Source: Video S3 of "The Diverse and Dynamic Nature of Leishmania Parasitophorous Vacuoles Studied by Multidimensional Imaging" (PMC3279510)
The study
The authors film living mouse macrophages infected with Leishmania amastigotes, and use 3D image analysis to follow the parasitophorous vacuoles (PVs, the compartments that house the parasites) and other acidic compartments of the host cell.

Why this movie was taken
To score small acidic vesicles separately from PVs in one fluorescence channel. Mouse bone marrow-derived macrophages carry L. amazonensis, which has no fluorescent label here. Green is Lysotracker, kept in the medium, which accumulates in acidic compartments and so marks both PVs and small vesicles. The sections are labelled A to C and appear to play one after another: A, Lysotracker with a box around the macrophage chosen for analysis; B, software spots of 1 µm placed on Lysotracker signal, coloured by mean intensity; C, spots (orange) after intensity thresholds were set to leave out PVs. The spots are software marks, not a stain. Views are renderings of confocal z-stacks. Filming began 2 h after infection; the printed clock gives time of acquisition, and probably restarts in each section. Last printed time 14:45 h. Scale bar 10 µm.

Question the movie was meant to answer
What happens over time to the small acidic vesicles and to the PVs in an infected macrophage?

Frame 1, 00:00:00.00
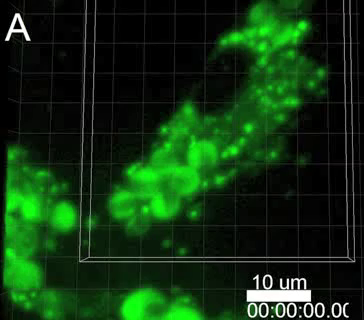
Two hours or so after infection, this macrophage already holds its acidic compartments in two forms: large vacuoles, probably PVs, crowded at one end, and many small vesicles spread through the rest of its elongated body. Lysotracker is a weak base that becomes protonated and trapped where proton pumps (V-ATPases) keep the lumen acidic, so it reports acidity but not the identity of the compartment. The small vesicles, about 1 µm across, are probably late endosomes and lysosomes, which normally travel along microtubules and deliver hydrolases and membrane to phagosomes.

In other studies, L. amazonensis amastigotes survive this acidic environment, and their PVs enlarge greatly by fusing with such vesicles and, at times, with each other. The experiment asks whether the small-vesicle pool is used up as PVs grow, or is replenished.

At this starting point the clustered vacuoles measure roughly 4 to 6 µm and are already acidified, which suggests that they have already fused with late endosomes or lysosomes. Several have dimmer interiors, perhaps where unlabelled amastigotes exclude the dye, although overlapping vacuoles in the rendering could look similar. Small vesicles remain abundant, especially toward the end away from the PVs. Neighbouring cells also contain large acidic vacuoles.

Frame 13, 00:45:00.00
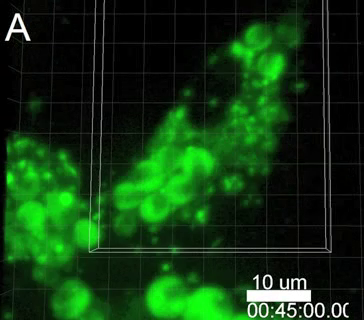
The macrophage is reorganising its acidic compartments faster than its PVs are growing. At the end away from the main cluster, where bright vesicles and irregular bodies were crowded together, two rounded vacuoles of about 4 µm stand out by 45 min, taking shape from 15 min on. They could be PVs growing as lysosomes fuse with them, or vacuoles already there and now less hidden: a dim round body was visible at the start. So the large vacuoles are not confined to one end, as I first suggested.

The original PVs shift against one another but stay separate and similar in size, still acidic. The bright vesicles strung along the cell body beside them are fewer and fainter, while many small ones persist in the middle. Fusion with PVs could consume them, but so could transport out of that region, and with 15 min between time points no single vesicle can be followed into a PV. A neighbouring macrophage, also loaded with acidic vacuoles, has moved closer.

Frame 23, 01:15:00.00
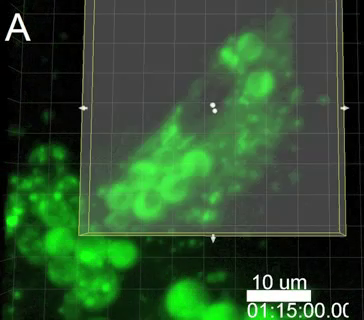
The macrophage is keeping its large acidic vacuoles as separate compartments while it moves them around. The two vacuoles at the far end have lasted another 30 min at about 4 µm, so they are stable organelles rather than brief clumps of vesicles. They have shifted 2 to 3 µm toward the main PV group, probably carried by microtubule motors or by the cell changing shape. The main PVs stay packed together without any merger I can identify.

Small vesicles between the two groups were already sparser and more scattered by 1 h. Delivery into PVs could do this, but so could dispersal or partial loss of acidity; the grey overlay now on the box rules out comparing brightness.

In the neighbouring macrophage, several vacuoles have moved 5 to 10 µm in the same direction, keeping their sizes, while many small vesicles lag behind. That suggests the cell is migrating or extending, with its vacuoles carried along.

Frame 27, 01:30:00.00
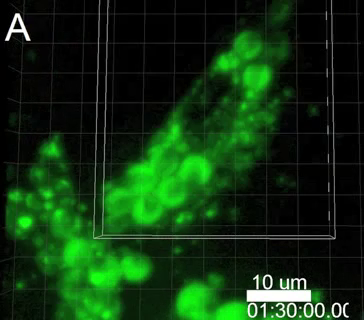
The macrophage still holds a substantial pool of small acidic vesicles, which weakens the idea that growing PVs are steadily using them up. With the overlay gone, many vesicles of about 1 µm line the side of the cell between the two vacuole groups, some right against a far vacuole. They surround a dim oval region, probably the nucleus, that excludes acidic compartments.

The PVs keep their number and size as far as I can tell. One at the edge of the cluster now has a clear dim notch, making it crescent-shaped; an unlabelled amastigote against its wall could do this, brought into view as the vacuole turned. The two far vacuoles have moved back about 1 µm, so their earlier approach looks more like wandering than directed transport.

In the neighbouring macrophage, large vacuoles advance another 3 µm while the opposite end narrows to a point that still contains vesicles. That cell is therefore elongating, perhaps as it migrates.

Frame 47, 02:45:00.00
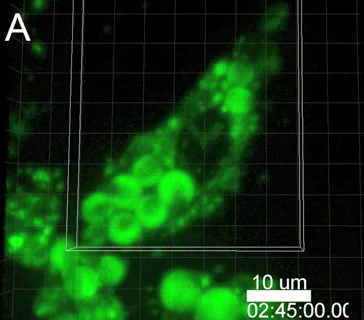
The macrophage is keeping its PVs as a stable group of separate, acidic compartments, and their contents are becoming easier to read. At least three now appear as rings or thick crescents around dim areas about 2 to 3 µm wide. This strengthens the idea that unlabelled amastigotes displace the dye there; in other studies, L. amazonensis often attaches to the PV wall. One PV remained a crescent through 02:30 and forms a nearly closed ring by 02:45, probably because it or its parasite turned. I see no merger and no clear enlargement.

The small vesicles are redistributed rather than plainly exhausted. They thin out along the side of the probable nucleus, now a clearer dim oval, but about half a dozen cluster beside the far vacuoles at 02:45, perhaps delivered by microtubule transport. No fusion is resolved.

In the neighbouring macrophage, the pointed end is blunted by 02:45, so its elongation was temporary or its rear has retracted.

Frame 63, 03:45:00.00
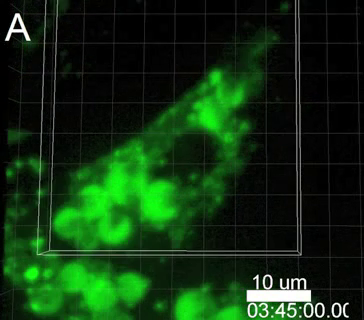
The macrophage is now rearranging its PV cluster, and this brings the first candidate for a PV merger. The PV between the large crescent nearest the probable nucleus and the ring at the cluster's edge was still distinct at 03:15, pressed against the crescent at 03:30, and gone from its place by 03:45, leaving a gap and one PV fewer to count. The crescent is now C-shaped and slightly taller, and the PV above broadens from about 5 to nearly 7 µm. The missing PV may have fused with either neighbour, but it could equally have slid behind them. The surviving dim notches still fit parasites against the PV walls.

At the far end, the rounded vacuoles have become one irregular clump, so my claim that they were stable now looks too strong; they may have deformed, overlapped or fused. A bright vesicle appears about 4 µm farther out by 03:15 and is closer in again by 03:30. If it is the same one, this two-way movement suggests opposing microtubule motors. Small vesicles still line both sides of the nucleus, so the pool is not exhausted.

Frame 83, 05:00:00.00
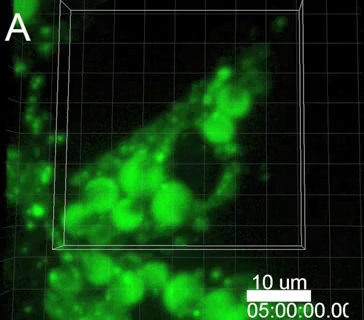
The macrophage is keeping its PVs separate while at least one of them rounds up and perhaps grows. The C-shaped PV beside the probable nucleus has lost its notch by 04:15 and is now a smooth oval of about 6 by 7 µm, slightly larger than at 03:45. Fusion with its missing neighbour or with vesicles could have filled it out, but the PV or its parasite may simply have turned, hiding the notch. The PV at the cluster's edge keeps its notch throughout, as expected if an amastigote stays attached to its wall.

At the far end, two round vacuoles of about 5 µm stand apart again, clearly so by 04:45, so the earlier clump was probably overlap or deformation rather than fusion.

Small vesicles still line one flank and the PV cluster, but beyond the nucleus they have drawn into a thin arc as the dim nuclear region lengthens. That looks like redistribution within a changing cell shape, not depletion.

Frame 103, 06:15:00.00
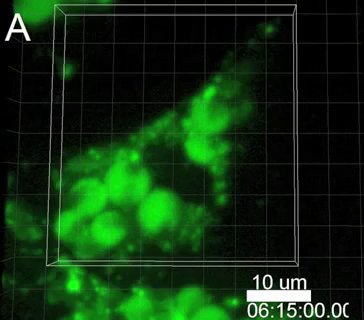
The macrophage's PVs stay separate and acidic, and their contents seem to turn faster than the PVs grow. The PV at the cluster's edge swings its notch between time points, opens wide at 06:00, then appears almost filled at 06:15 at about the same size. Rotation of the PV or its attached amastigote would explain this, so losing a notch, as the smooth oval PV did earlier, is weak evidence of fusion. That oval PV remains about 6 by 7 µm, so any growth has not visibly continued. At 05:15 the far vacuole nearest the nucleus briefly shows a dim centre, which suggests it too is a PV holding a parasite.

The far pair moves about 2 µm closer to the main cluster as the probable nuclear region shortens, and the cell end beyond tapers into a thin process with a vesicle near its tip. Small vesicles thin to a narrow row along one flank but persist as a beaded string beside the nucleus, so depletion remains unproven.

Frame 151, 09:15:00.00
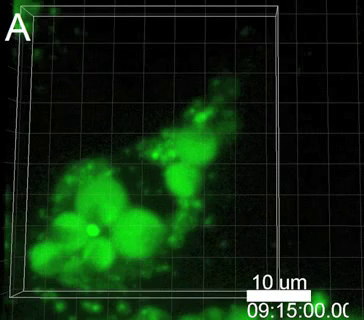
The macrophage is now clearly enlarging some of its PVs, so I gave up on growth too early last time. The oval PV beside the probable nucleus expands gradually from about 6 by 7 to 8 by 8 µm, and the PV next to it also fills out toward 8 µm, while the notched PV at the cluster's edge stays near 5 µm. The far pair grows as well: its projected area rises by about a third by 09:00, mainly in the vacuole farther from the nucleus, now about 7 µm wide. Growth therefore seems to be regulated PV by PV. With no sudden jump and no neighbouring PV lost, piecemeal vesicle fusion is more likely than PV merger in this interval. For the oval PV, about twenty 1 µm vesicles could supply the added membrane but far too little volume, so fluid probably enters too.

Small vesicles become sparser along the flank but persist near the far pair and nucleus, compatible with partial consumption or with redistribution. An intense vesicle of about 2 µm appears between the PVs by 09:15; its docking or fusion is unproven.

The thin process shortens as the PV end advances about 4 µm, suggesting migration.

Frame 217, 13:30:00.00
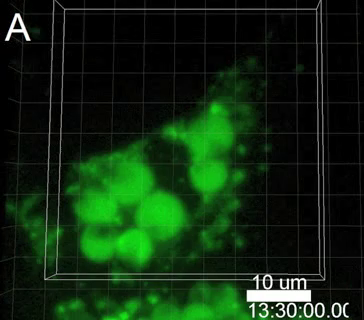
The macrophage's two largest PVs have stopped growing for now, holding at about 7 to 8 µm, while the smaller PVs stay near 5 to 6 µm, perhaps slightly fuller. The far pair also holds its size. All five PVs in the main cluster remain separate and acidic, with no merger in this interval. The rearmost PV shows a deep notch by 12:45 that lasts to 13:30, and the rounded PV beside the nucleus has a shallow dent facing its neighbours at 12:30 to 12:45, so even a large PV may still hold an amastigote on its wall.

A bright vesicle, probably the one that lay between the PVs, sits against the small, earlier-notched PV from about 11:00 to 12:45. By 13:30 it is no longer distinct and that PV is brighter on the same side. This is the best candidate yet for vesicle fusion, though overlap could hide it.

Small vesicles are fewer and fainter beside the far pair, but many remain scattered along the outer flank, so the pool is redistributed and perhaps partly consumed. After 12:00 the main cluster and the far pair both move about 5 µm toward the far end, keeping their spacing. The whole cell body is therefore shifting, reversing its earlier advance, so that movement was not sustained migration.

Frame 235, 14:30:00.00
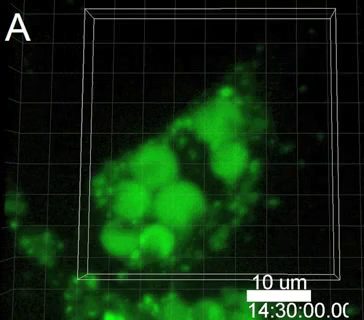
The macrophage is still shifting as a whole, carrying its PVs with it as intact, separate compartments. Between 13:45 and 14:15 the main cluster moves about 3 µm toward the far end, and the far pair moves about as far the same way, probably driven by actomyosin. All five main PVs remain acidic, with no clear growth or merger.

Their contents still appear to turn. The PV that brightened at 13:30 shows a notch by 13:45 that lasts to 14:30, consistent with an attached amastigote, and a vesicle of about 1 µm is visible against it from 14:00. I would therefore downgrade the earlier fusion candidate: PV rotation or a hidden vesicle could explain that brightening.

Small vesicles persist around the PVs and, more sparsely, along the outer flank. A few now overlie the narrowing nuclear region, probably lying above or below the nucleus. The pool is still being redistributed, not exhausted.

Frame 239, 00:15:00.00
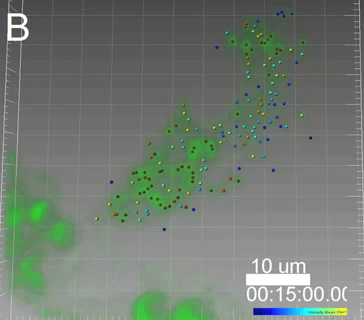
The clock has restarted, so this is the same macrophage early in filming, with its acidic compartments now sorted by how much Lysotracker they hold. The strongest marks sit on the PVs and on vesicles at the far end, while weaker ones dominate the cell body between. Vesicles there may be less acidic, or simply so small that their signal blurs; Lysotracker intensity is not a calibrated pH.

Several marks fall on each PV, often in arcs around a dim interior, which fits dye displaced by an unlabelled amastigote. The roughly 150 marks are therefore not a vesicle count until PVs are excluded, and isolated weak ones outside the cell may be background.

Against 14:30, the contrast is plain: the early cell is longer and thinner, its PVs are about 4 to 6 µm rather than up to 8, and its midregion holds many more scattered vesicles. That favours a shrinking or less acidic small-vesicle pool more than I allowed, though compaction and crowding could hide vesicles later.

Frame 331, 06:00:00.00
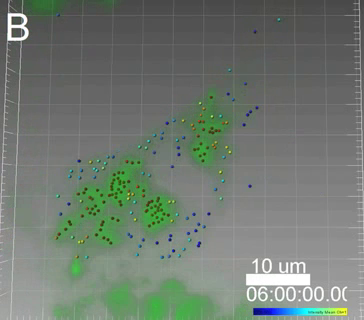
The macrophage is relocating its small acidic vesicles rather than exhausting them. Weak Lysotracker marks fill the midregion at 1 to 2 h, then clear from a dim oval by 3 h and line its sides, as expected if vesicles are excluded by the nucleus. By 06:00 they flank the PV cluster, with a patch beyond the rounded PV nearest the nucleus. Meanwhile the far pair comes closer to the main cluster, by very roughly 9 µm, as the cell compacts.

The weaker marks are not obviously fewer overall, so I leaned too far toward early loss of the pool last time; any marked decline must come later, or be offset by new vesicles.

The strong marks increase, but on the PVs: those tracing arcs at 3 h now pack the interior of the rounded PV. One enlarging or turning vacuole that holds dye across more of its lumen would do this, so they do not count delivered vesicles. Marks near the neighbouring macrophage may be its own signal.

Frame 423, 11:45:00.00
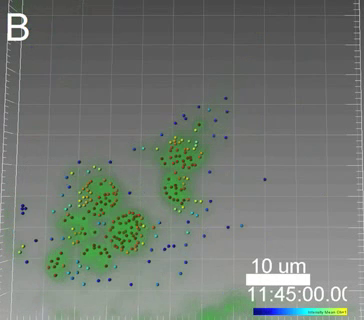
The macrophage is enlarging selected PVs while its small acidic vesicles thin out only slightly, and the two remain linked only by timing. The rounded PV near the nucleus grows from just under 7 to about 7.7 µm, mostly by 09:30, adding very roughly half to its volume. Its strong marks roughly double over the same period, more than volume alone predicts, so dye probably also fills more of the lumen as a notch turns out of view. The far vacuoles grow too, mainly before 09:00: the one farther from the nucleus reaches about 7 µm, so growth is not confined to the main cluster. The notched PVs stay smaller, and none merge.

Weak marks fluctuate, averaging slightly under 70 up to 08:45 and about 60 from 09:00 to 11:45. The string along one flank between the two PV groups nearly disappears, while others persist around the PV margins. A fall this small, beside swings of ten or more between time points, fits modest consumption by PVs, but lost acidity, general dimming or crowding against PVs could also produce it. Isolated marks beyond the PV-rich end may be background.

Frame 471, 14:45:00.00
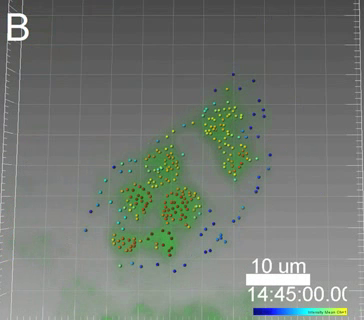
The macrophage is shifting its whole body toward the far end while its PVs diverge in how much Lysotracker they hold. The main cluster moves about 10 µm and the far pair about 9 µm, mostly after 12:45, with the PV-rich end travelling slightly farther, suggesting that it is being pulled in, probably by actomyosin.

From 13:15 the far vacuoles, then the PV at the top of the main cluster, drop from strong to intermediate marks, while the notched PV stays strong. All the large PVs dim over these hours and the notched PV was already among the brightest, so a general loss of signal, such as bleaching, would carry the dimmer PVs across the cut-off first. The far pair and the top PV do seem to lose a larger fraction, which could add partial loss of acidity, dilution or a change in depth.

The rounded PV stays near 7.5 to 8 µm, so growth has paused. At 12:15 the notched PV seems joined to a neighbour but is separate again by 12:45, so this was contact or overlap, not fusion.

Weak marks now outline much of the cell edge and avoid the probable nucleus. They are no fewer than at 11:45, so small vesicles persist, mainly at the periphery.

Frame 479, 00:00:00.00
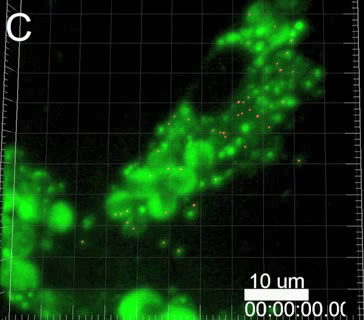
The clock has restarted, so the same macrophage is again at the start of filming, now with marks meant to report only its small acidic vesicles. About 40 marks remain of the roughly 150 counted at 00:15 in the earlier analysis. They are densest in the dim middle of the cell, and the 4 to 6 µm PVs are largely unmarked.

The selection seems to capture a weaker class of vesicle: many bright 1 µm vesicles in the midregion and at the far end carry no mark, while a few marks still overlie PVs, on or above them. A vesicle that acidifies or fills could therefore leave the count without fusing, and a PV that loses dye, as some seemed to late on, could enter it. The trend will be more informative than the total.

Two marks beyond the PV-rich end sit on discrete Lysotracker-positive bodies, so I was too quick to suspect background there; they may lie in the macrophage's thin, unlabelled edge.

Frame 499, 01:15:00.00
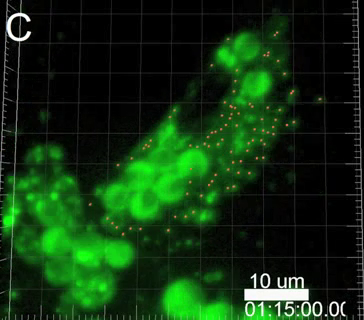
The macrophage is probably shifting its small acidic vesicles from a bright to a weaker class rather than losing them. Marked vesicles rise from about 40 to 90, mostly in the first 30 to 45 min, then level off, while the bright, unmarked vesicles of the midregion become fewer. Partial loss of acidity, fission or dispersal of clumped vesicles could explain this; so could new lysosomes or dye still equilibrating. I earlier offered consumption by PVs for the fading bright vesicles, but this rise makes net depletion unlikely at this stage.

The midregion fills with scattered weak vesicles, and others come to line both flanks of the PV cluster. Marks over the PVs mostly disappear, so the count now separates the two classes better. It is still imperfect: a dim body of about 4 µm below the PV cluster carries several marks up to 01:00, and may be a weakly acidic vacuole. The PVs show no clear merger.

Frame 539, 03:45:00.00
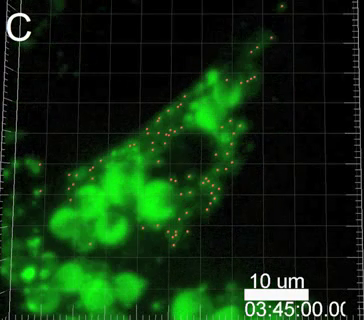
The macrophage is keeping most of its small acidic vesicles but sorting them to its margins. Marked vesicles fall only modestly, from about 90 to 75, with a brief dip near 50 at 03:30, and two of those now lie in the neighbouring cell. They leave the midregion as the dim oval, probably the nucleus, opens between 02:30 and 03:45, and come to line both its sides and the outer edge of the PV cluster. Exclusion by the nucleus explains this better than consumption by PVs, and the dip recovers too fast to be lasting loss.

Both PV groups move roughly 7 µm toward the PV-rich end, while vesicles remain in the thin process behind them. With a large vacuole in another cell almost stationary, this looks like migration rather than drift.

The PV beside the large crescent again disappears between 03:30 and 03:45, taking the cluster from six clear PVs to five. The crescent gains little by itself, from about 6 to 6.3 µm, but the PV above broadens from about 5 to nearly 7 µm, and together these gains could hold the volume of a 5 µm PV. Fusion with one of these neighbours, more likely the upper one, is therefore at least as plausible as displacement behind them.

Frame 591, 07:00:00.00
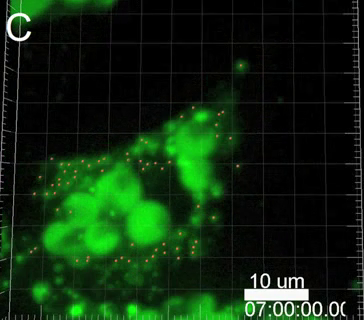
The macrophage is compacting, and its small acidic vesicles gather in pockets around the PVs more than they disappear. The far pair comes about 4 to 5 µm nearer the main cluster, mostly gradually, while the thin process shortens and a vesicle near its tip ends up closer to the cell body, probably as actomyosin retracts the rear. Marked vesicles fluctuate between about 55 and 80, are still near 80 at 06:45, and drop to about 60 only at 07:00, so there is no steady decline. They nearly vanish from the flank of the probable nucleus facing away from the other vesicle-lined edge, but spread over the outer side of the PV cluster and persist beneath the rounded PV. Sorting by transport and cell shape therefore explains more than consumption, although modest loss to PVs remains possible.

The rounded PV loses its notch by 04:15, then stays near 7 µm, while the notched PV keeps turning. The far pair meanwhile gains about half in projected area, so acidic vacuoles at that end are enlarging. The elongated bodies above the notched PV, which I treated as separate, now look more like opposite sides of one PV about 7 µm wide, perhaps around a parasite. No sixth PV reappears in the cluster, so a merger there is not excluded.

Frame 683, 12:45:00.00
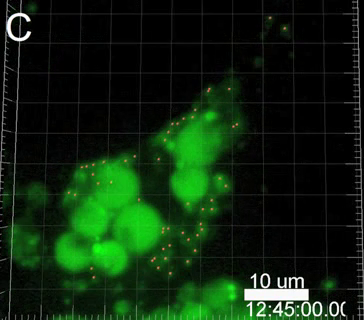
The macrophage is enlarging selected PVs while its small acidic vesicles decline only modestly. The rounded PV grows gradually from about 7 to 7.5-8 µm, mostly by 09:45, then holds, and the far pair gains about a quarter in projected area by 09:00 and then also holds, while the notched PV keeps turning but stays near 5.5 µm. The elongated bodies above become one smooth vacuole of similar overall width by 07:45, as expected of a single PV whose parasite turned.

Marked vesicles fluctuate, averaging near 60 up to 09:00 and nearer 55 afterwards. Fusion of about ten could supply most of the membrane the rounded PV gained, but only a small part of its volume, so fluid influx or unmarked bright vesicles probably contribute. The marks also shift from the outer and lower edges of the PV cluster toward the space between the rounded PV and far pair, so sorting continues.

A bright, unmarked vesicle of 1.5-2 µm lies between the PVs by 09:15 and against the notched PV from about 11:00 to 12:45, still distinct. Proximity alone is therefore not enough for rapid fusion.

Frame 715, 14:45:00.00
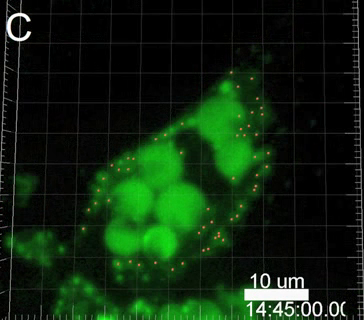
The macrophage ends filming with its small acidic vesicles spread around its margin and its PVs still separate. Marked vesicles fluctuate but finish near 50 to 55, about as at 12:45, so the fall from the early peak of about 90 has not continued. They now outline both flanks, the far end and the rear of the PV cluster, while PVs and the probable nucleus, a clear dim oval, occupy the centre. Crowding explains this placement better than consumption.

The main cluster moves about 7 to 8 µm toward the far end, slowing after 14:15, as in whole-cell movement. The rounded PV stays near 8 µm.

The bright vesicle between the PVs is fainter at 13:00 and gone by 13:15, after hours of contact. Fusion is possible and would barely enlarge a 5 µm PV, but a smaller vesicle at that PV's outer edge from 14:00 may be the same one displaced. Overall, selected PVs grew while a vesicle pool persisted; its transfer into PVs was never resolved.

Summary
The macrophage houses its unlabelled amastigotes in acidic PVs, while smaller Lysotracker-positive vesicles, probably late endosomes and lysosomes, circulate around them. At 00:00 it is elongated, with large vacuoles of 4 to 6 µm and many bright vesicles in its midregion. By about 01:15 the bright vesicles are fewer and weaker ones more numerous. By 03:45 vesicles line the cell margins and a dim oval, probably the nucleus, and several PVs are crescents. In a companion movie of this study (Video S1), phase contrast shows such Lysotracker crescents curving around amastigotes in their PVs.

Growth is mostly gradual and selective. The PV beside the nucleus reaches 7 to 8 µm, mostly between 06:15 and 09:45, its neighbour grows similarly, and the far pair roughly doubles in projected area between 03:00 and 09:00, while a notched PV stays near 5 µm. One PV merger is possible: between 03:30 and 03:45 the main cluster goes from six clear PVs to five as two neighbours gain size, and the sixth never reappears. Hiding behind a neighbour remains possible. Other apparent mergers fit rotation or overlap. The cell compacts, bringing the far vacuoles, probably PVs too, closer to the main cluster. By 14:45 separate PVs crowd the centre and small vesicles ring them. Vesicle fusion probably supplies some PV membrane, as lysosome fusion with L. amazonensis PVs is known from other work (PMC2562527), but no transfer was resolved here.

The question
The movie answers partly. PVs persist as acidic compartments and several enlarge: compare section A at 00:00, 06:15, 09:15 and 14:30. Small vesicles move to the margins and become fewer after an early peak: section C marks go from about 40 at 00:00 to nearly 100 at 01:00, then average about 70 from 03:00 to 06:45, 60 from 07:00 to 09:00 and 55 afterwards, with swings of ten or more between time points. Weak marks in section B peak at 01:00 too, at about 100, but end near their starting number of about 65. Section A at 00:00 and 14:30 also shows loss of bright midregion vesicles that section C largely excludes. The pool therefore shrinks from its peak but is not exhausted. One cell, 15 min intervals, gradual dimming and intensity thresholds cannot separate fusion from lost acidity, crowding or replenishment.

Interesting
1. Growth differs among PVs in one cytoplasm: by 09:15 the enlarged PV beside the nucleus has lost its notch while the notched PV stays small. Tight parasite attachment might limit growth, or the growing PV might simply hide its parasite; a shallow dent in the large PV at 12:30 to 12:45 favours the second. The size difference is fairly certain, the link is not. Fluorescent amastigotes with a PV-membrane marker (LAMP1) would test it.

2. Weak vesicles roughly double in the first 45 min to 1 h of section C as bright ones decline. Fission, partial loss of acidity, new lysosomes or dye equilibration could explain this. I am moderately sure of the shift, unsure of its cause. Ratiometric pH dextran, preloaded into lysosomes and imaged every few seconds, with uninfected controls, would separate these.

3. From 09:30 to 14:45 all large PVs lose Lysotracker signal, the far pair and the top PV by about 16% in displayed brightness and the notched PV by about 5%. Bleaching may explain the shared part; the difference could mean PV-specific pH or dilution as fluid enters. Confidence is low to moderate, since depth matters and displayed brightness is not calibrated. Ratiometric pH imaging with PV volume measurements and V-ATPase inhibition would test it.

